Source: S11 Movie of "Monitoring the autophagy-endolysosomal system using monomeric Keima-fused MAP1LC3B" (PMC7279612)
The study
The authors made transgenic mice expressing LC3B, a protein found on autophagosomal membranes, fused to mKeima, an acid-stable fluorescent protein whose excitation depends on pH. They test whether it can report on the autophagy-endolysosomal system in the animals and in cultured mouse embryonic fibroblasts (MEFs).

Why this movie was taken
It is one of a set of medium-switch recordings with and without chloroquine (CQ), a lysosomotropic agent used to inhibit lysosomal degradation. Live MEFs expressing mKeima-LC3B are kept in nutrient-rich medium (DMEM) for 80 s, then the medium is changed to starvation medium (EBSS) plus 50 μM CQ. Single panel, merged confocal image (Z-stack = 2): green is mKeima excited at 458 nm (neutral pH), red is mKeima excited at 561 nm (acidic pH); overlap looks yellow to orange. The caption gives one image every 5 s; the printed clock runs from 0 to about 5 min 42 s. Scale bar 20 µm.

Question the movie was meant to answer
How does the balance of acidic and neutral signal in mKeima-LC3B-positive compartments behave over time when DMEM is replaced by EBSS containing CQ?

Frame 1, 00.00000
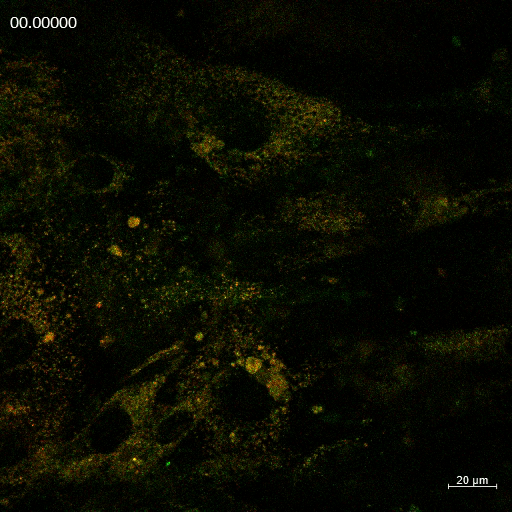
These fibroblasts carry mKeima-LC3B as a reporter of autophagy. Cytosolic LC3B is lipidated onto growing autophagosome membranes, and the copies on the inner membrane are delivered to lysosomes when the two fuse. mKeima resists lysosomal proteases, so its excitation ratio can report the pH around it even after delivery: neutral in the cytosol and new autophagosomes, acidic in autolysosomes. The coming switch sets two influences against each other. Amino-acid and serum loss normally relieves mTORC1 inhibition of autophagy and promotes lysosomal acidification, whereas chloroquine, a weak base trapped in acidic compartments, raises their pH and impairs autophagosome-lysosome fusion.

At time zero the cells are still in nutrient-rich DMEM, and their reporter pool is already mixed. Fine puncta and haze fill the cytoplasm around dark nuclei, with comparable neutral and acidic signal in most places, so basal autophagy is probably delivering some LC3B to acidic compartments. Larger bodies, several micrometres across, sit beside some nuclei, where lysosomes usually gather; they are probably autolysosomes or clusters of them. A few spots lean acidic and a few neutral, so compartments differ. Mixed signal could mean intermediate pH or unresolved neighbouring vesicles, and one frame cannot separate these.

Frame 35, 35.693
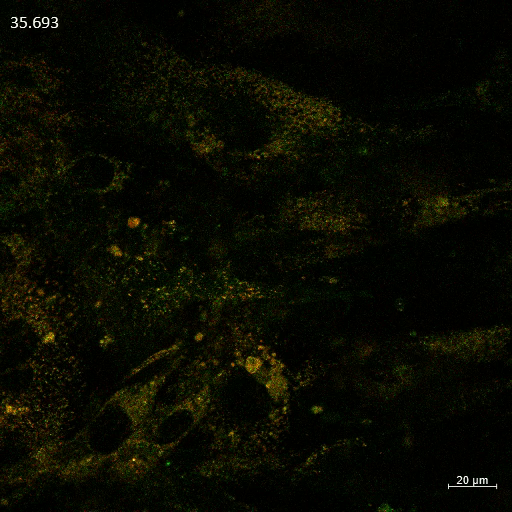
The cells are probably still in DMEM by the caption's timing, and for the first 30 s their reporter balance holds steady in individual compartments, which suggests that LC3B delivery and lysosomal proton pumping are near steady state.

Between about 31 and 36 s the picture changes abruptly and unevenly. In the cell at the left edge, the acidic-leaning body beside the nucleus and a nearby patch gain relative neutral signal, as does a small isolated body outside that area. The small round body above the lower central nucleus leans more acidic instead, as does the larger round one farther up. Opposite shifts within 5 s, while some patches brighten in both signals and others dim in both, fit a focal jump better than pH changes in single organelles, because it samples different vesicles.

The jump may come from handling of the dish. In companion recordings, including one where DMEM is simply replaced by fresh DMEM, similar focal jumps accompany the medium exchange, so the exchange could be starting here, well before the 80 s in the caption.

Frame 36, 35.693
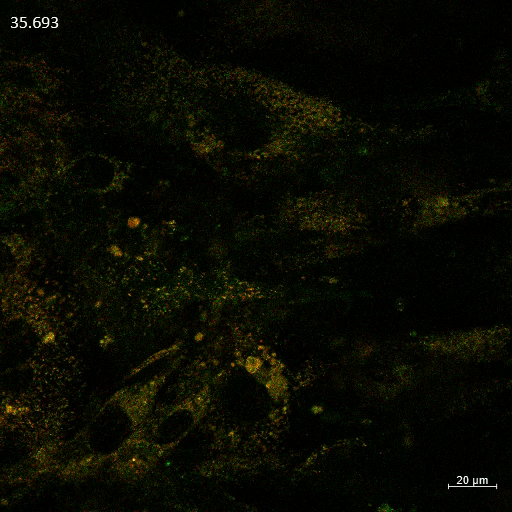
The cells show no biological change here, because no time has passed: the clock still reads 35.693 and every vesicle, down to the fine puncta, matches the previous image. This is the same moment repeated, so the match cannot be counted as evidence that compartment pH or LC3B delivery is stable, and it does not test whether the shifts just before it came from focus or from the organelles.

The compartments remain as mixed as before. The large rounded body above the central cells keeps its acidic lean, while the scattered puncta below it range from neutral-leaning to acidic-leaning. That range probably reflects LC3B-positive compartments at different stages of maturation, and no shared acidic or neutral response is visible yet.

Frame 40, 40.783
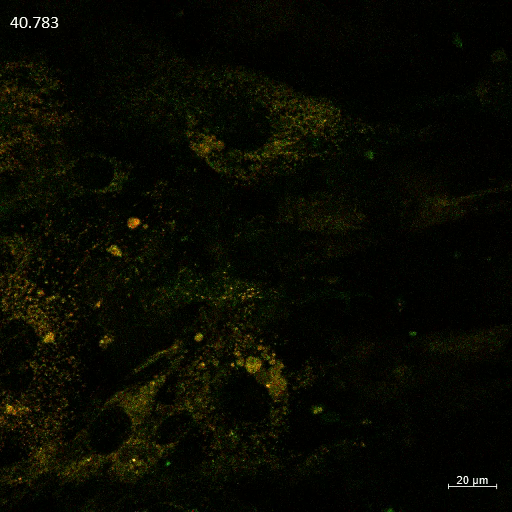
The cells lose signal in both channels over these 5 s, without a coherent pH change. Neutral and acidic signals each fall by nearly a fifth across the field, most strongly in the two spindle-shaped cells on the right, and many fine puncta in the central cell are lost. A pH change should push mKeima's two excitation signals in opposite directions, so a joint loss fits cytoplasm leaving the focal plane.

The large upper cell supports this: a granular band of cytoplasm roughly 10 µm deep, with a clear edge, appears below its nucleus. Fibroblasts usually advance about a micrometre per minute or less, so a different level of the cell is probably being sampled. The same joint dip accompanies medium exchange in the companion recordings, including DMEM to fresh DMEM, so medium is probably being exchanged now despite the caption's 80 s.

The large bodies that stay in view are the better pH readout. The isolated rounded one remains acidic-leaning and the cluster beside the lower central nucleus remains mixed, so these probable autolysosomes have not yet answered any new medium.

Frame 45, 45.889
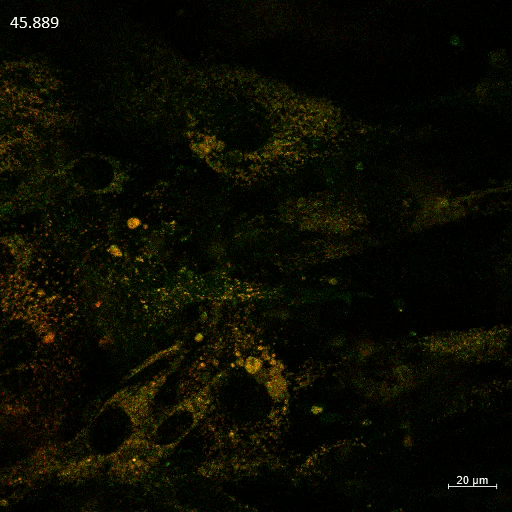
The left-edge cell is now turning acidic, and in its larger body this looks like a real pH response. The perinuclear body gains about a fifth in acidic signal while losing about two fifths of its neutral signal, and the fine puncta of the same cell also gain acidic signal. Opposite changes in mKeima's two excitations are what falling pH predicts. Two dimmer structures, the lower cluster in that cell and the small body beside it, lose both signals and are still affected by focus.

Elsewhere, cytoplasm returns in both signals: the right-hand spindle cells brighten, fine puncta reappear in the central cell, and the margin of the smaller lower nucleus sharpens. Autophagosomes usually take minutes to form, so these puncta are existing compartments coming back into focus. Most of the other cells have not clearly left their earlier balance.

A response that begins at one side just after the focal dip is what incoming medium would produce. In a companion recording, a DMEM to EBSS exchange gives a similar dip and then an acidic rise, so EBSS has probably reached the left-edge cell first.

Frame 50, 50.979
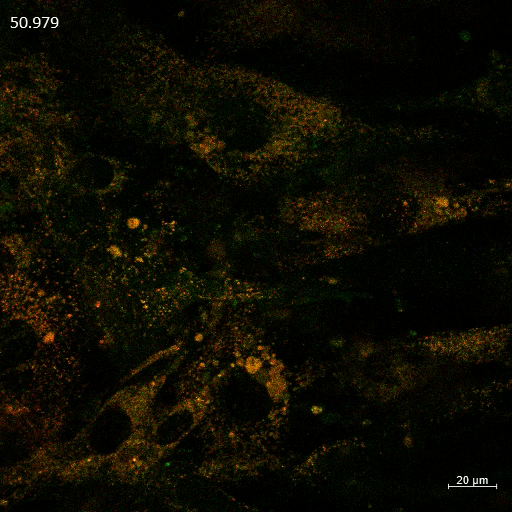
The fibroblasts now acidify across the whole field, the first clear shared response, and the probable cause is the arrival of starvation medium. The granular cytoplasm of the large upper cell, the right-hand spindle cells, the bodies beside the lower central nucleus and the small round body above it all become more acidic-leaning within 5 s. Acidic signal across the field is up by more than a quarter from its level at 31 s while total neutral signal is almost unchanged, and in the large bodies beside the lower nucleus acidic signal rises as neutral signal falls. Some refocusing continues, since a cluster of rounded bodies sharpens in the upper spindle cell, but focus alone should move both signals together.

Companion recordings support this reading. DMEM to EBSS gives the same quick acidic rise, whereas fresh DMEM, or chloroquine added without a change of base medium, does not.

In other MEFs, an hour of amino-acid starvation lowers lysosomal pH through V-ATPase assembly (PMC9385660). This response takes seconds, so changed extracellular ions or loss of weak bases may contribute. The paired lower cells' cytoplasm shifts too, through unresolved vesicles or a slight fall in cytosolic pH.

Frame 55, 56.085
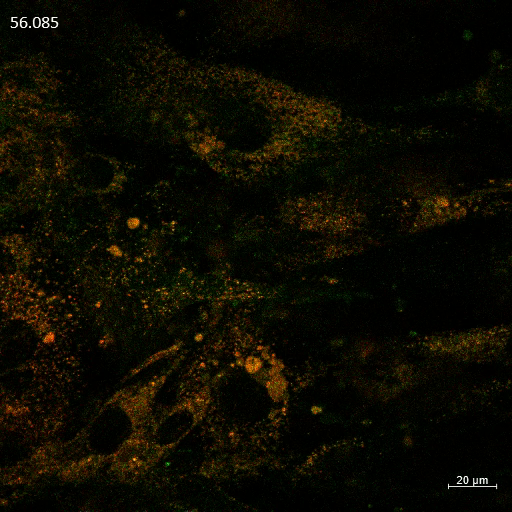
The cells hold their new acidic lean and in places deepen it, as expected if EBSS has shifted their LC3B-positive compartments to lower pH. The left-edge perinuclear body gains more acidic signal with no neutral gain, becoming the most acidic-leaning of the large bodies, and the lower body of the pair above the central cell loses neutral signal while its acidic signal holds. The body right of the lower nucleus, which had been nearly balanced, also stays on the acidic side, although it keeps more neutral signal than its neighbours.

The rise has slowed sharply compared with the 5 s before, so the population is close to a new balance between proton pumping and proton leak. Neutral and acidic signals now both dip slightly across the field, which fits residual refocusing.

The large body beside the lower nucleus now shows a rounder rim and uneven interior. It is probably an autolysosome with unevenly distributed contents or a tight vesicle cluster seen at a new level, rather than a newly formed organelle.

Nothing yet shows chloroquine's expected opposite effect, a move toward neutral.

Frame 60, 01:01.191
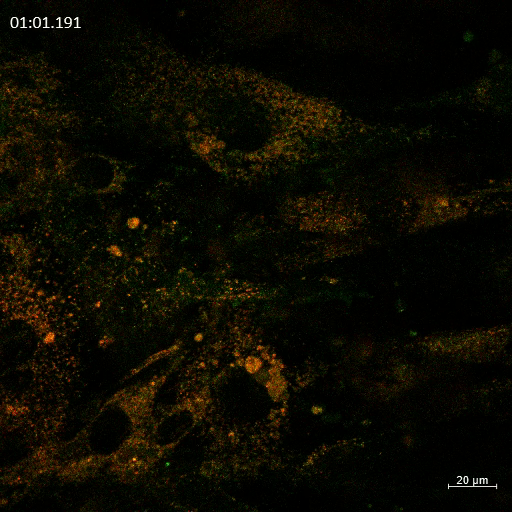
The cells' acidification levels off. The field keeps the acidic balance it reached 5 s earlier, and both mKeima signals fall by the same small fraction, so this loss says nothing about pH. It is strongest in the right-hand spindle cells, where the cluster of rounded bodies in the upper one blurs until only one stands out; this cytoplasm is probably leaving focus, since digestion should not remove the protease-resistant mKeima in 5 s.

Compartments within the plateau are not identical. The large upper cell's perinuclear cluster loses neutral signal and leans further acidic, as does the upper of the two large bodies beside the lower nucleus, while the left-edge perinuclear body eases back slightly. The body right of the lower nucleus keeps its neutral share.

A plateau lasting about a minute followed the acidic rise when EBSS alone replaced DMEM in a companion recording. Here the new medium should also carry chloroquine, so the level reached now, rather than the starting DMEM state alone, is the peak from which its effect must be judged.

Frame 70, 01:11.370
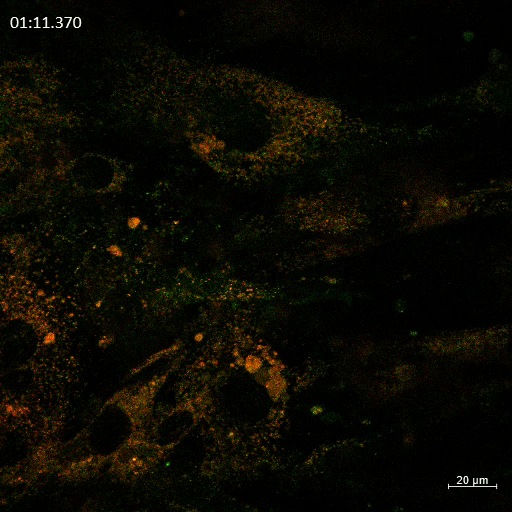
The LC3B-positive compartments now split into two groups, which suggests that chloroquine has begun to act on some small ones while large ones are still acidifying. The small body between the left-edge cell and the paired lower cells, a punctum above it and the body right of the lower nucleus move back toward neutral. In the punctum neutral signal rises as acidic signal falls slightly, the opposite of the change about 20 s earlier. The right-hand body loses acidic signal with its neutral signal steady, returning to about its starting balance.

The isolated rounded body, the body below it and the two large bodies beside the lower central nucleus instead lose a little neutral signal while holding or slightly gaining acidic signal. Their proton pumps may still outrun the drug, or chloroquine may take longer to fill a larger, better buffered lumen.

Fine cytoplasmic puncta and the upper spindle cell mainly dim, which fits slow focal drift, perhaps with some bleaching. The whole field has just started to fall from its acidic peak, too little yet to assign to chloroquine alone.

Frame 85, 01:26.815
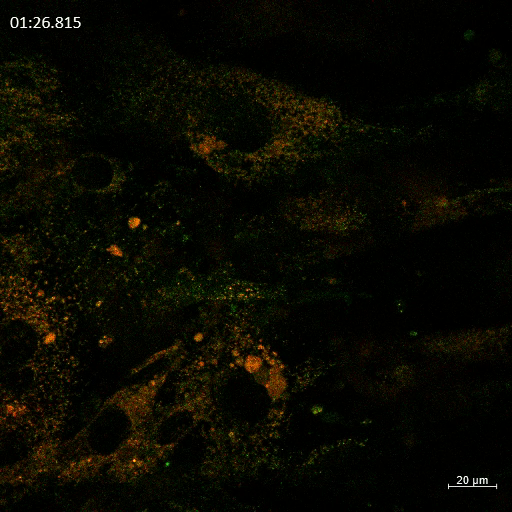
The small LC3B-positive compartments continue to lose their acidic lean while the large ones stand at or near their most acidic. The granular cytoplasm of the upper-left cell, the punctum and small body beside the left-edge cell and the body right of the lower nucleus all lean less acidic than at 71 s; the right-hand body is already more neutral than at the start. The left-edge perinuclear body has begun to ease. The two large bodies beside the lower central nucleus, the body below the isolated one and the large upper cell's perinuclear cluster have meanwhile become slightly more acidic-leaning, mainly by losing neutral signal.

The caption's 80 s passes without the focal jump or abrupt response seen earlier, so the medium was more probably exchanged around 36 to 46 s. Chloroquine must cross two membranes and become protonated before it raises pH, which would let fast acidification in EBSS appear first and neutralisation follow. In the small compartments the change is still mostly loss of acidic signal, so focal drift or bleaching may contribute. No burst of starvation-induced puncta is visible.

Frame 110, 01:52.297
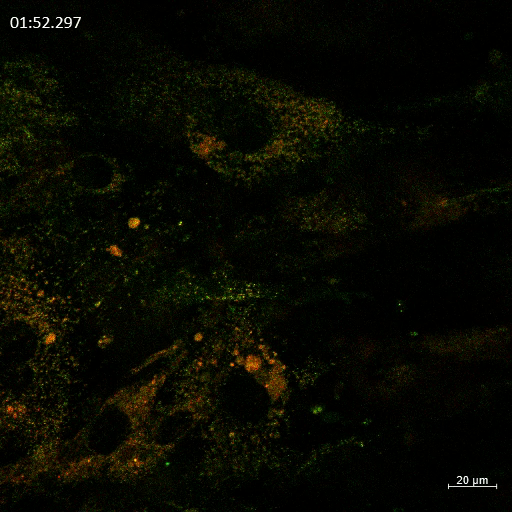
The cells have now given back nearly all of their starvation-associated acidification, as expected if chloroquine is overtaking proton pumping. The field's overall balance is close to where it began in DMEM, about 70 s after the apparent medium exchange. Puncta in the left-edge cell and the granular cytoplasm of the upper-left and large upper cells become progressively less acidic-leaning over 25 s, and the body right of the lower nucleus is clearly neutral. Nuclear outlines and large bodies stay in register, so a focal shift is unlikely.

Across the field the change is mainly loss of acidic signal, to which bleaching may contribute. In the isolated rounded body and the left-edge perinuclear body, however, neutral signal rises as acidic signal falls, which bleaching cannot explain. In the companion recording with EBSS alone the acidic plateau persisted far longer, so this early reversal points to the drug.

The large bodies beside the lower nucleus remain strongly acidic-leaning, perhaps through greater buffering and continued proton pumping. No swelling or burst of puncta is evident, so starvation-induced autophagosome formation is not yet visible.

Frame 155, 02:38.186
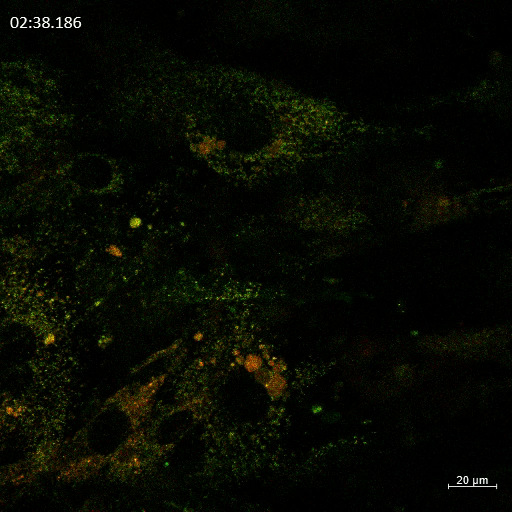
The cells, nearly 2 min after the apparent medium exchange, show a sustained move toward neutral in many LC3B-positive compartments, past their DMEM starting balance, as expected if chloroquine is entering acidic vesicles and binding protons faster than their pumps restore them. Fine puncta in the left-edge and large upper cells shift progressively over 46 s, and the isolated rounded body goes from acidic-leaning to slightly neutral-leaning without leaving focus, losing acidic and gaining neutral signal. The diffuse signal of the paired lower cells keeps much of its acidic lean, so bleaching or channel drift alone now fits poorly.

The response is uneven: the body just below the isolated one, the small round body above the lower nucleus and the large bodies beside that nucleus stay acidic-leaning. Size alone therefore does not explain resistance; buffering, pump activity or drug access may differ. The large bodies now look rounder and more separate, possibly early osmotic swelling, though refocusing could do this. No burst of new puncta is evident.

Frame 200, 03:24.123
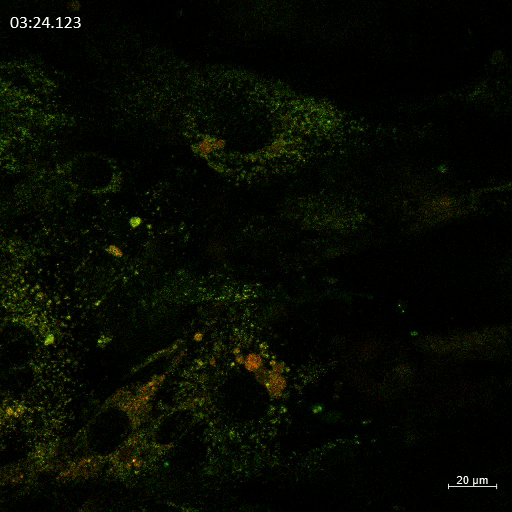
The LC3B-positive compartments keep neutralising more than 2.5 min after the apparent medium exchange, consistent with chloroquine accumulating inside them, and the response is now reaching bodies that had resisted. The left-edge cell's perinuclear body moves stepwise over 46 s from slightly acidic-leaning to clearly neutral-leaning, and the cluster lower in the same cell follows more slowly, only to a mixed state. Small bodies around the lower central nucleus also gain relative neutral signal, while the two large bodies beside them and the upper cell's perinuclear cluster stay acidic-leaning. The holdouts may retain protons better. PH-insensitive autofluorescence such as lipofuscin could add to them, but it cannot dominate, because the same bodies changed balance when the cells acidified.

The paired lower cells now lose some acidic lean too, so they are a weaker control against bleaching than I suggested; the staggered timing within one cell, with neutral signal rising as acidic signal falls, is better evidence. Some puncta below the central nucleus look rounder and more distinct, possibly through osmotic swelling of existing vesicles, but starvation-induced autophagosome formation is still not evident.

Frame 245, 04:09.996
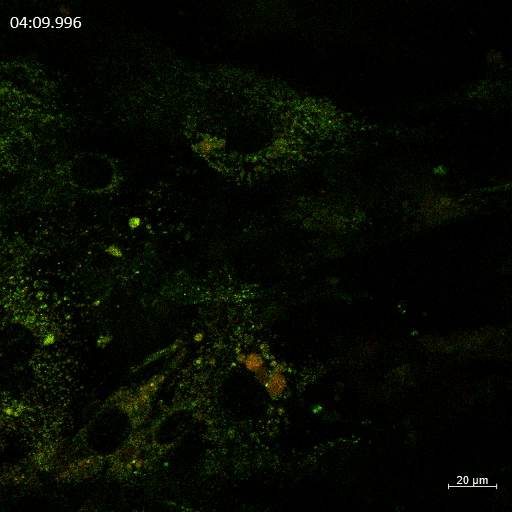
Chloroquine's neutralising effect is now overtaking several late-responding compartments, nearly 3.5 min after the apparent medium exchange. The body below the isolated round one moves gradually over 46 s from acidic-leaning to neutral-leaning, and the lower cluster in the left-edge cell goes from mixed to mostly neutral. The large upper cell's perinuclear cluster stays acidic-leaning until about 3:55, then becomes mixed. Stronger buffering, greater proton pumping or slower drug accumulation could explain the delay.

The two large bodies beside the lower central nucleus remain distinctly acidic-leaning, although the upper one is losing some acidic signal, so a minor share of pH-insensitive lipofuscin is still possible there. The paired lower cells' cytoplasm also loses much of its acidic lean, perhaps because unresolved acidic vesicles neutralise, though bleaching of the acidic-excited signal may contribute. Existing puncta persist without an obvious increase in number, so reporter neutralisation still precedes any visible starvation-induced autophagosome formation.

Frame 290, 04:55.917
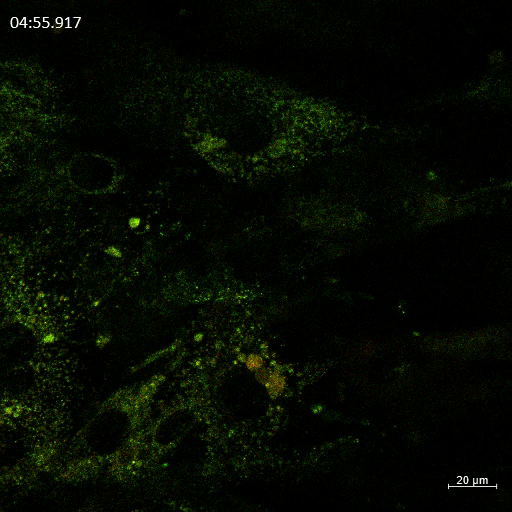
Chloroquine's neutralisation is now nearly general, a little over 4 min after the apparent medium exchange, with the late compartments giving way at different times. The small round body above the lower central nucleus goes from mixed to neutral-leaning, mostly by about 4:25. The large upper cell's perinuclear cluster continues more gradually from mixed to neutral-leaning. In the paired lower cells, the acidic signal that fades is concentrated in the granular patch beside one nucleus, which supports unresolved acidic vesicles over a change in cytosolic pH.

The two large bodies beside the lower central nucleus are still the most acidic-leaning, but they too are changing: both lose acidic signal and gain neutral signal, and the lower one becomes mixed. That opposite movement is a pH response rather than bleaching, and it leaves lipofuscin at most a minor share of their signal. Stronger buffering or slower drug accumulation could explain their delay. Puncta do not clearly multiply or swell, so the response remains mainly a pH change in existing compartments, with no visible starvation-induced autophagosome burst.

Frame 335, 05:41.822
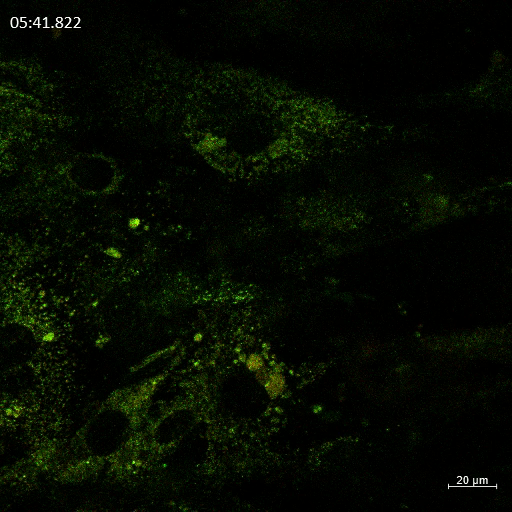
The last strong holdouts are now losing their acidity, about 5 min after the apparent medium exchange. The two large bodies beside the lower central nucleus stay slightly acidic-leaning until about 5:16, then become mixed, with both gaining neutral signal as acidic signal falls. This fits probable autolysosomes whose buffering or proton pumping is finally overtaken by chloroquine; bleaching could add to the acidic loss but not to the neutral gain.

Most other compartments have reached a plateau: the isolated round body, the left-edge perinuclear body and the large upper cell's cluster stay neutral-leaning, with no visible recovery of acidity. Dark gaps widen beside the paired lower cells' granular patch, possibly from vacuole swelling, but refocusing could do the same.

The cells first acidified as EBSS apparently arrived, yet chloroquine has erased that gain and most of the original acidic signal within minutes. With no burst of puncta, this recording shows acidification and then staggered neutralisation of existing LC3B compartments; it does not measure autophagosome formation or blocked fusion.

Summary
LC3B joins growing autophagosome membranes, and the copies inside are carried into lysosomes. There mKeima survives digestion and reports acidity. Starvation normally promotes lysosomal acidification, while chloroquine, a weak base, binds protons inside acidic vesicles and raises their pH.

In DMEM the fibroblasts held a steady mixed balance for about 30 s. A focal disturbance at 36 to 41 s probably marks the medium exchange, earlier than the caption's 80 s. Acidic signal then rose, first in the left-edge cell at 46 s and field-wide by 51 s, peaking near 1 min. Small compartments turned back toward neutral by 1:11 while large bodies stayed near their most acidic until about 1:27. By 1:52 the field was near its starting balance, and by 2:38 many compartments leaned neutral, including the isolated round body. The left-edge perinuclear body followed by 3:24, the body below the isolated one by 4:10 and the large upper cell's perinuclear cluster by 4:56. The two large bodies beside the lower central nucleus became mixed after about 5:16. Acidity did not recover, and no burst of new puncta appeared.

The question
The balance moves in two phases: acidic within seconds of the apparent exchange, then toward neutral over minutes, compartment by compartment, ending well below its DMEM start. The key times are 0:31 (baseline), 1:01 (acidic peak), 2:38 (split response) and 5:42 (near-general neutral lean).

Companion recordings help assign causes. EBSS alone gave a similar acidic rise that lasted about a minute until DMEM returned; fresh DMEM left the balance nearly unchanged. Chloroquine in DMEM, or in EBSS after 60 min of starvation, moved cells toward neutral without a clear acidic rise. The first phase is therefore probably the switch to EBSS and the second chloroquine. In those chloroquine recordings neutralisation was half complete within 10 to 15 s of the exchange, against more than a minute here; slow mixing or active acidification could explain the delay. Refocusing, uncertain switch timing and merged channels prevent exact pH values or onset times.

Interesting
1. The cells acidify within about 10 s of the apparent arrival of starvation medium, even though it contains chloroquine. In other MEFs V-ATPase assembly lowers lysosomal pH within an hour of starvation (PMC9385660), so this speed may also involve extracellular ions or loss of weak bases. I am confident of the acidic rise, less of its mechanism. EBSS matched to DMEM for bicarbonate and pH, with and without amino acids, and bafilomycin would test it.

2. Compartments neutralise at different times, even within the left-edge cell, and the two large bodies beside the lower central nucleus come last. They may differ in buffering, proton pumping or drug accumulation. Their acidic rise and late neutral gain argue against lipofuscin dominating. I am confident of the stagger, less of its cause. Per-organelle ratios calibrated with ionophores, LAMP1 labelling and longer recording would help.

3. The small body right of the lower nucleus starts near balance, turns acidic with the rest, then is among the first to become neutral. It could be a partly acidified amphisome, a weakly buffered autolysosome or an unresolved mix of vesicles. My confidence in its identity is low. LAMP1 and LysoTracker imaging with correlative electron microscopy could identify it, and a lipidation-defective LC3B would test whether its signal needs membrane conjugation.

